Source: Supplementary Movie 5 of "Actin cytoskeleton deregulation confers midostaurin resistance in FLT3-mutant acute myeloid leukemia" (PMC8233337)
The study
The authors work with human FLT3-ITD acute myeloid leukemia cell lines, either sensitive to the FLT3 inhibitor midostaurin or grown in rising doses until resistant (MID-Res). They test what the small GTPase RAC1, the actin cytoskeleton and cell mechanics have to do with the drug response, including contact with bone marrow stromal cells.

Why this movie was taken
It is one of three films of co-cultures taken while the plate is shaken (the others show untreated sensitive and untreated resistant cells). Here midostaurin-resistant MV4-11 leukemia cells were put on a layer of HS-5 human mesenchymal stromal cells and treated with the RAC1 inhibitor Eht1864. The movie description says 12 hours of Eht1864; the main text speaks of Eht1864 plus midostaurin for 24 h, so the exact treatment is unsure. Single panel, greyscale transmitted light, no fluorescent marker. 186 frames; no clock or scale bar is visible in the frames supplied, and the frame interval is not given.

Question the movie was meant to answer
How do treated leukemia cells on the stromal layer behave when the plate is shaken?

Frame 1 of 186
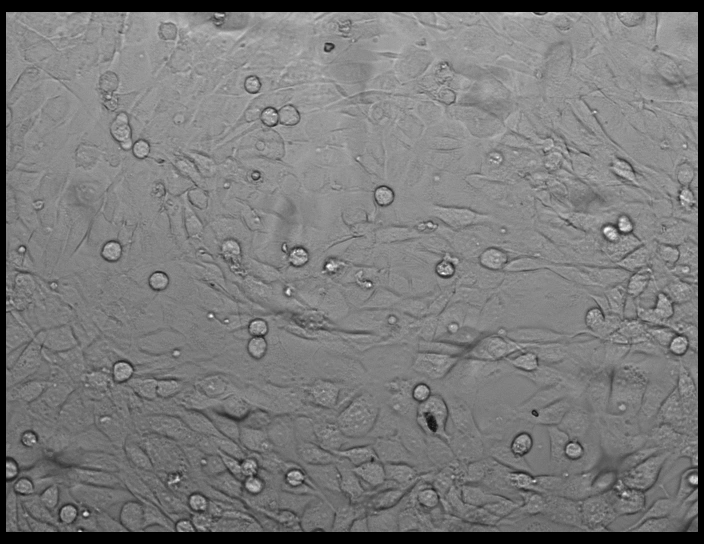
Two cell types share this dish. HS-5 stromal cells form the floor: the spindle-shaped and flattened cells spread into an almost continuous, overlapping sheet. On it sit MV4-11 leukemia cells, most probably the compact, round, sharply outlined cells, present singly or in pairs; a few could instead be stromal cells rounded up for division, since nothing is labelled.

In bone marrow, stromal cells hold leukemia cells through integrins such as VLA-4 binding VCAM-1, and through CXCL12 signalling to CXCR4, and this contact shelters them from drugs. RAC1 acts downstream of such receptors, driving Arp2/3-dependent actin branching that helps a cell widen and strengthen its contact. Eht1864 holds RAC proteins in an inactive state, so it should weaken that grip, though it may act on the stroma as well. Shaking tests this mechanically: fluid drag should move weakly held cells while firmly held ones stay put.

At the start, the leukemia cells are sparse and mostly round, with no obvious spreading on the stroma. A few granular, irregular bodies with attached fragments are probably dying cells or debris. The stromal sheet remains largely spread. Roundness alone does not show weak adhesion, because these cells normally grow in suspension; only movement relative to the stroma will tell.

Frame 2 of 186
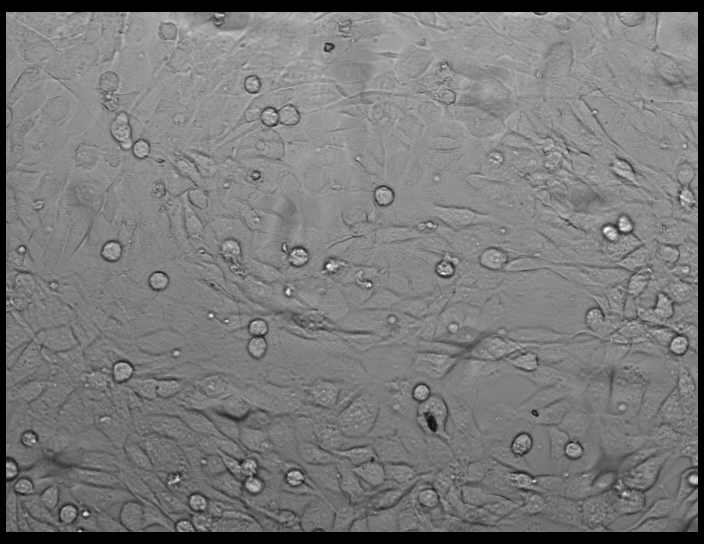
Neither the leukemia cells nor the stroma respond visibly over this single frame step. The round cells, including the touching pair and the singles lying on open, flat stretches of stroma, keep their positions relative to the stromal outlines beneath them, and even the small bright bodies, probably debris or cell fragments, stay put.

This stillness does not yet show that the leukemia cells are firmly held. If loose-looking fragments do not move either, the fluid is probably exerting little drag at this moment, either because shaking has not begun or because the interval is too short. Even a cell with RAC1 inhibited and a weak grip would rest on the layer under its own weight in still medium. These frames therefore serve as a baseline: adhesion is tested only once the medium visibly pushes on the cells.

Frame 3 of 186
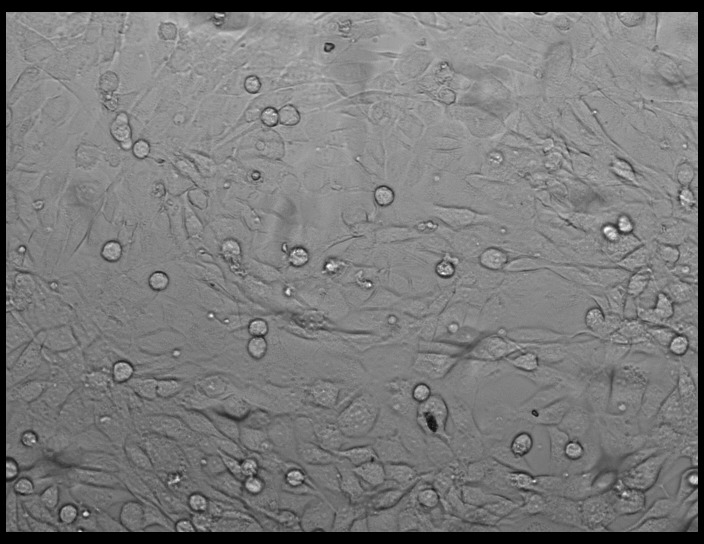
The co-culture again shows no visible response: the round cells, the blebbed cell with a ragged cap of attached material, and the bright pair lying against the stromal processes all keep their shape and their place on the HS-5 layer. The stromal cells also hold their outlines, with no sign of their processes retracting or of the sheet being pulled.

A leukemia cell whose grip was failing under flow would be expected to rock, roll or slide before its shape changed, and none does so here. The small loose-looking bodies are equally still, so the medium is probably still exerting little drag, although some of these bodies could be stuck to the stroma. The effect of RAC1 inhibition on adhesion therefore remains untested, and this frame only extends the resting baseline.

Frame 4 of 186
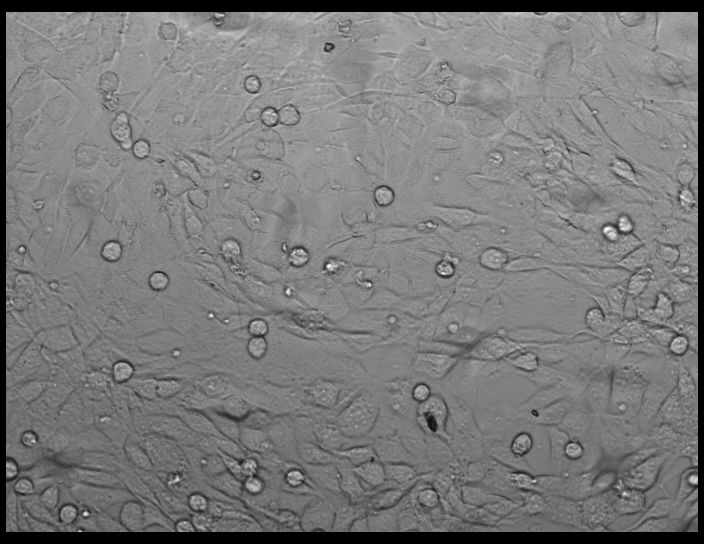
The co-culture remains at rest: no leukemia cell rocks, rolls or slides on the HS-5 layer, and the stromal cells keep their outlines and processes. The blebbed cell still carries its ragged cap, the refractile pair stays together beside the stromal processes, and the tiny bodies on the open stretches of the sheet have not drifted.

Because the smallest bodies stay as still as the round cells, this stillness still cannot separate a firm grip from a lack of visible fluid drag. It also says little about slower processes, such as actin remodelling, death or division, since the time between frames is unknown and probably short. Whether RAC1 inhibition has loosened these cells therefore remains open.

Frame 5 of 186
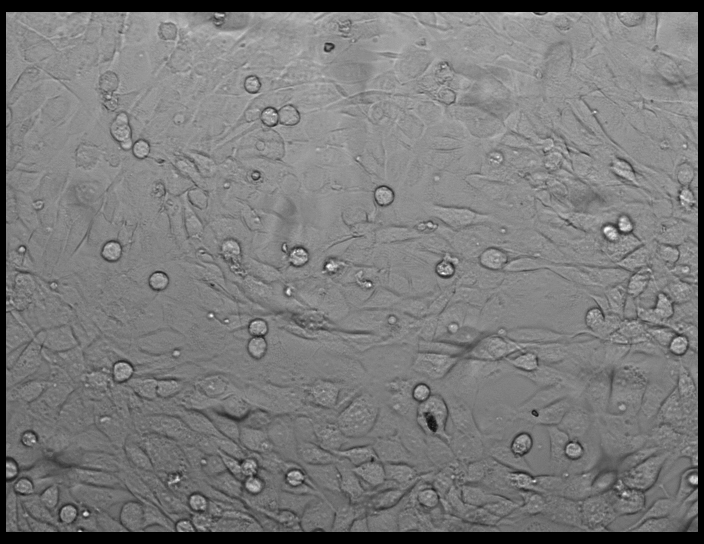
The co-culture stays at rest for another step. The single round cell on the open stromal stretch, the blebbed cell with its ragged cap, and the oval cell beside a tapering stromal process all keep their place and shape relative to the HS-5 outlines. The small bodies nearby have not drifted, and the stromal sheet shows no flexing or retraction.

With nothing displaced, even among the smallest bodies, there is still no sign of fluid drag strong enough to test the leukemia cells' hold. Their behaviour so far fits either a firm grip or simple resting under gravity, so it says nothing yet about whether Eht1864 has weakened RAC1-dependent adhesion.

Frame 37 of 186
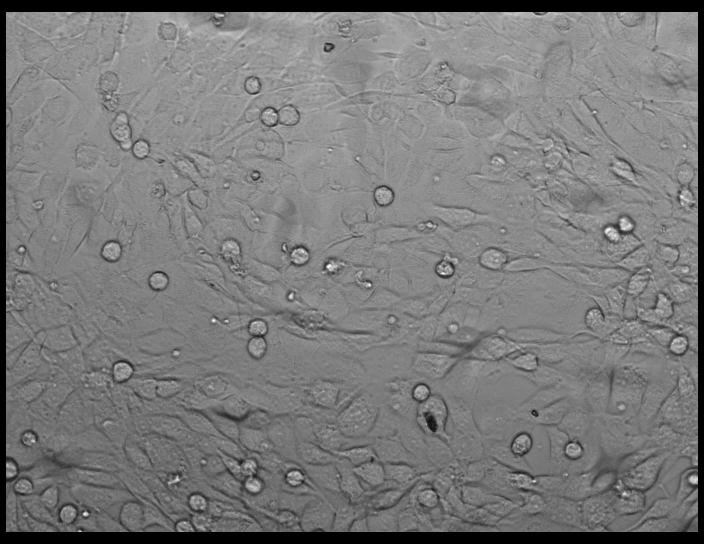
The medium begins to push on the co-culture at about frame 10, and the leukemia cells differ in how they respond. About six of some thirty sharply outlined round cells rock: both cells of the refractile pair, the round cell near the centre, the granular body beside it, a single toward the upper edge and a smaller granular cell farther off. They swing together, as passive bodies in moving fluid would. The pair sways by up to about half a cell diameter, the central and upper cells by about a sixth. A small blurred body above the layer swings by more than a whole diameter, so the medium is clearly moving. The HS-5 outlines stay fixed beneath them. The pair keeps swinging back, which suggests a small, compliant attachment, perhaps a membrane tether or a narrow adhesive patch, rather than a cell lying free.

Most other round cells hardly move, including singles and pairs on open stroma and the blebbed cell, and none detaches. With drag now evident, their stillness is better evidence of a hold on the layer. Blocking RAC1 would be expected to limit contact spreading and could leave weak anchors like the pair's, but this film alone cannot show that Eht1864 caused it; poor health of these cells is another possibility.

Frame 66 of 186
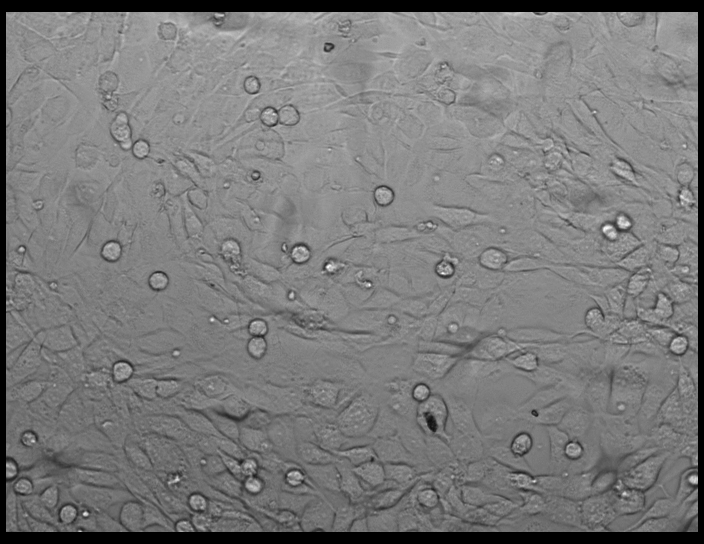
The loose contacts are starting to shift as well as rock, although none has let go. The same round cells remain on the HS-5 layer, with none lost or newly settled. Between about frames 38 and 66 the place around which the refractile pair swings moves by about a sixth of a cell diameter. The round cell near the centre also settles a little away from its starting site, in a different direction. Since both still swing back after each push, their bonds probably slip and re-form, or their tethers lengthen, while enough of them hold.

Most of the moving bodies, the pair included, now swing about a third less than at first, so the drag is probably gentler. The central cell is the exception: it swings as widely as before, so its contact seems to have become softer than its neighbours'.

The remaining contacts probably rely on integrin or other adhesion bonds that do not need continuing RAC1-driven spreading. Gravity could also help weakly bound cells stay, and looser cells may have left before filming. The stromal sheet shows no retraction, so its support appears intact. Any effect of Eht1864 on adhesion must come from comparison with the untreated films.

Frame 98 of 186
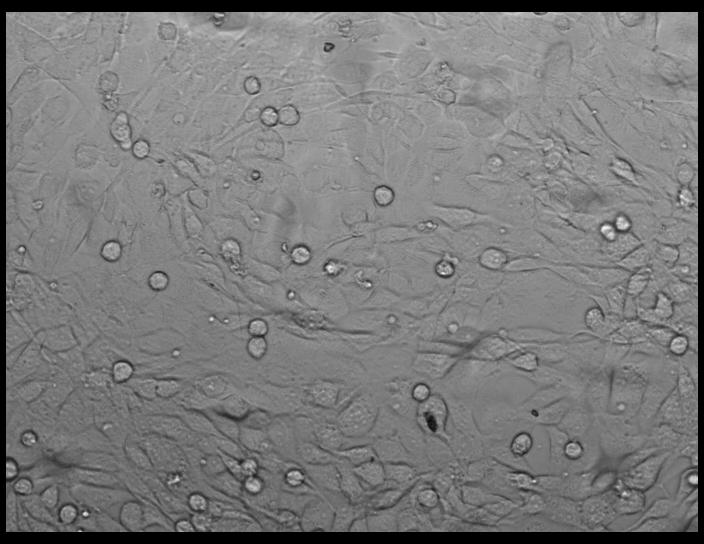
The loosest leukemia cells are creeping while they rock, so their contacts yield slowly under the repeated pulls. The refractile pair now swings around a place about a fifth of a diameter from where it swung when shaking began. The round cell near the centre has moved a similar distance from its resting site, in a different direction, and a notch has opened where it meets a stationary small body and a stromal process. The same singles and pairs remain, with none lost or newly arrived, and the two cells of the pair stay together, so their mutual contact withstands the drag too.

The creep is gradual and the swing does not widen. This suggests bonds that break and re-form a little farther on, or a tether that lengthens under load, rather than sudden failure. In other leukocytes, flow draws thin membrane tethers from the cell (PMC8230032), so the second is plausible here. Passive yielding fits better than crawling, since no protrusion is seen and neighbours do not move.

The other round cells neither spread nor crawl, as expected if RAC1-driven protrusion is blocked, but probably also because the film is too short to show it. Whether Eht1864 made the yielding contacts weak cannot be told from this film.

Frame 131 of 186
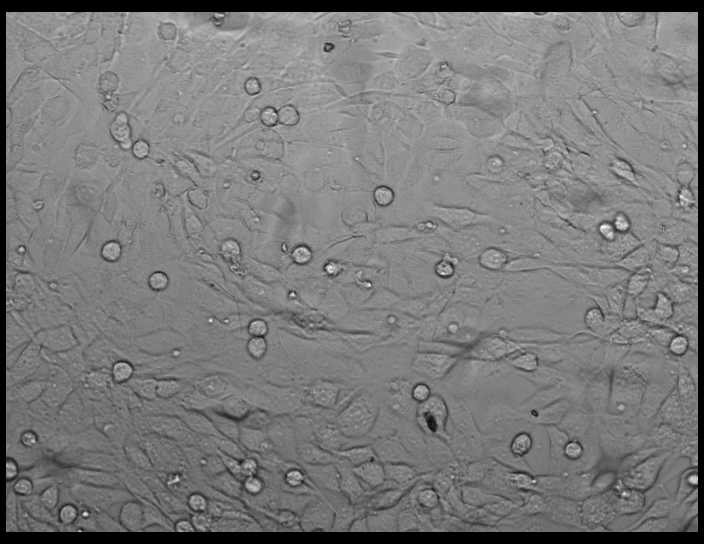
Slow yielding continues at the loosest contacts, though none has reached a breaking point. The round cell near the centre now sits about a fifth of a diameter from its resting site, and its hold on the stationary small body and process beside it has drawn out into a narrow neck. Its contact therefore looks as if it is peeling from one edge. The refractile pair has also crept on, by up to about a third of a diameter since shaking began. The granular body beside the central cell shifts a little too, while the other singles and pairs keep their sites and the stromal outlines are unchanged.

Within the refractile pair, the cell nearer the stromal process swings about a fifth more than its partner, while the partner has crept farther, so the pair has turned slightly. The two contacts probably differ in stiffness and in how fast they slip. Cell-to-cell bonds could then help keep a cell in place even where its own grip on the stroma is poor, although this is a guess.

The sway has not widened steadily, so the bonds probably re-form nearly as fast as they fail. Most round cells are held more tightly than this drag can test. None of this shows whether Eht1864 set that range.

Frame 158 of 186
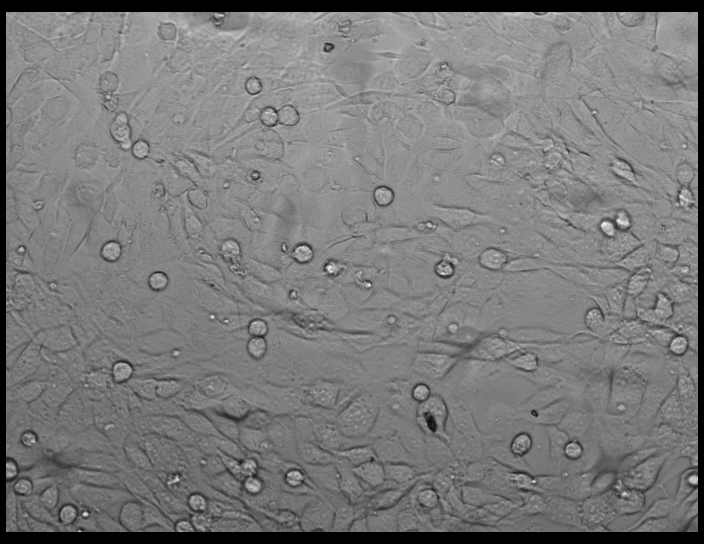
The loose leukemia cells keep yielding slowly without letting go. The contact of the round cell near the centre is now a thin neck, and the cell has moved about a quarter of a diameter from its resting site, widening the gap to the stationary small body it lay against. The refractile pair has crept on as well, by up to more than a third of a diameter since shaking began. No cell has detached, arrived or visibly spread, and most singles and pairs stay put.

The same six cells that moved from the first pushes are still the ones that sway, so no further cell has visibly loosened. They swing in step, the pair by up to about a third of a diameter and the central cell by about a fifth, which fits passive deflection by the medium. Their slow creep is not shared: the pair, the central cell and the upper single move off in different directions. If the fluid alone set the creep, it should carry all of them one way, so the geometry of each anchor probably decides where its cell goes.

The sway is about as small as at any time since shaking began, so these bonds are not failing suddenly. Whether RAC1 inhibition made the mobile contacts softer remains a question for the untreated films.

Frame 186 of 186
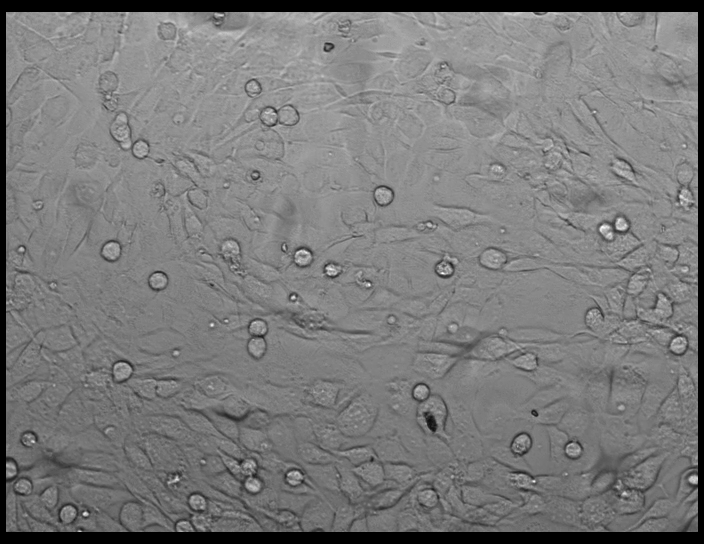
The co-culture ends with a few leukemia cells partly peeled but none released. The round cell near the centre rests more than a quarter of a diameter from its starting site, and only faint strands now seem to bridge the gap to the small body and process it was held by. The refractile pair has crept by up to about two fifths of a diameter since shaking began. The single toward the upper edge loosens most in the last ten or so frames: it tilts and shifts by nearly a fifth of a diameter. The smaller granular cell is thrown farthest, by about half its diameter or slightly more.

All of these still swing together and recover in part, so sway and creep are added to each other. The swings are larger again than in the previous stretch, and the plate also jolts more, so harder shaking explains part of this. The upper single's swing grows more than its neighbours', which suggests that its own contact is also weakening.

Touching pairs on open stroma and most singles stay still, about twenty-five of some thirty round cells in all, so attachment varies strongly from cell to cell. RAC1 inhibition could leave some contacts narrow enough to peel, but this film cannot separate that from natural variation or poor cell health. Only the untreated films can show whether Eht1864 changed the share of loose cells.

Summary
HS-5 stromal cells form a spread, anchored floor, and the round cells on it, probably MV4-11 leukemia cells, are held by contacts of very different stiffness. In other work AML cells hold to marrow stroma through VLA-4 with VCAM-1 and through CXCL12 with CXCR4 (PMC3259714), and RAC1-driven actin branching can broaden such contacts.

Times are frame numbers, as the interval is unknown. The co-culture is still in frames 1–8. Shaking begins at about frame 10. From then on about six of some thirty sharply outlined round cells rock in step with each other: the refractile pair, the central cell, the granular body beside it, the upper single and a smaller granular cell. The other twenty-five or so hardly move, and neither does the stroma.

The moving cells also creep. Averaged over many swings, the central cell ends more than a quarter of a diameter from its resting site, and the pair about a third to two fifths from where it swung when shaking began. They creep in different directions although they sway together. The central cell's contact draws out into a neck and then faint strands, while the upper single loosens mainly in the last ten or so frames. No cell comes free.

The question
Under shaking, most treated cells keep their place, while about a fifth rock on flexible contacts that slowly yield. Frames 1–8 give the resting state, frames 37 and 66 the rocking and first shift, and frames 98 to 186 the gradual peeling. The authors describe these cells as starting to detach; the film shows such a start in a few cells, but no release.

The untreated films give a comparison. About two thirds of round cells rock in the sensitive co-culture (21 of 32), and almost none in the untreated resistant one (one slight mover of 30). The treated resistant cells, six of 31, fall between, as expected if RAC1 inhibition loosened some of them. This is one field per condition, however, and the plate itself jolts most in the sensitive film and least in the untreated resistant one, so unequal shaking could produce the same order. Cells lost before filming would be missed, and the exact treatment is uncertain.

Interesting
First, the central cell appears to peel from one edge. Its swing stays as wide when the other moving bodies swing less after about frame 40, so its contact probably softened early and then drew out. Other leukocytes form thin membrane tethers under flow (PMC8230032), and this may be one. I am confident of the creep and the narrowing neck, less of what the strands are. A membrane dye on the leukemia cells, filmed during and after shaking, would separate stretched tethers from slipping bonds.

Second, several faint, round, low-contrast outlines lie among the stroma and do not visibly move. They could be leukemia cells tucked beneath stromal cells, a sheltered position known from other co-cultures, or simply flat stromal cells or nuclei. My confidence is low. Labelling each cell type and taking confocal side views would decide.

Third, the granular body beside the central cell looks ragged through frame 158, looks compact at times from about frame 166, and is compact and sharply edged in frames 180–186. It also shifts gradually, so it is probably turning or lifting on its anchor, and a dying cell may thus loosen too. I am fairly sure of the change, less of its meaning. Annexin V or a viability dye during shaking would test whether the moving cells are the dying ones.

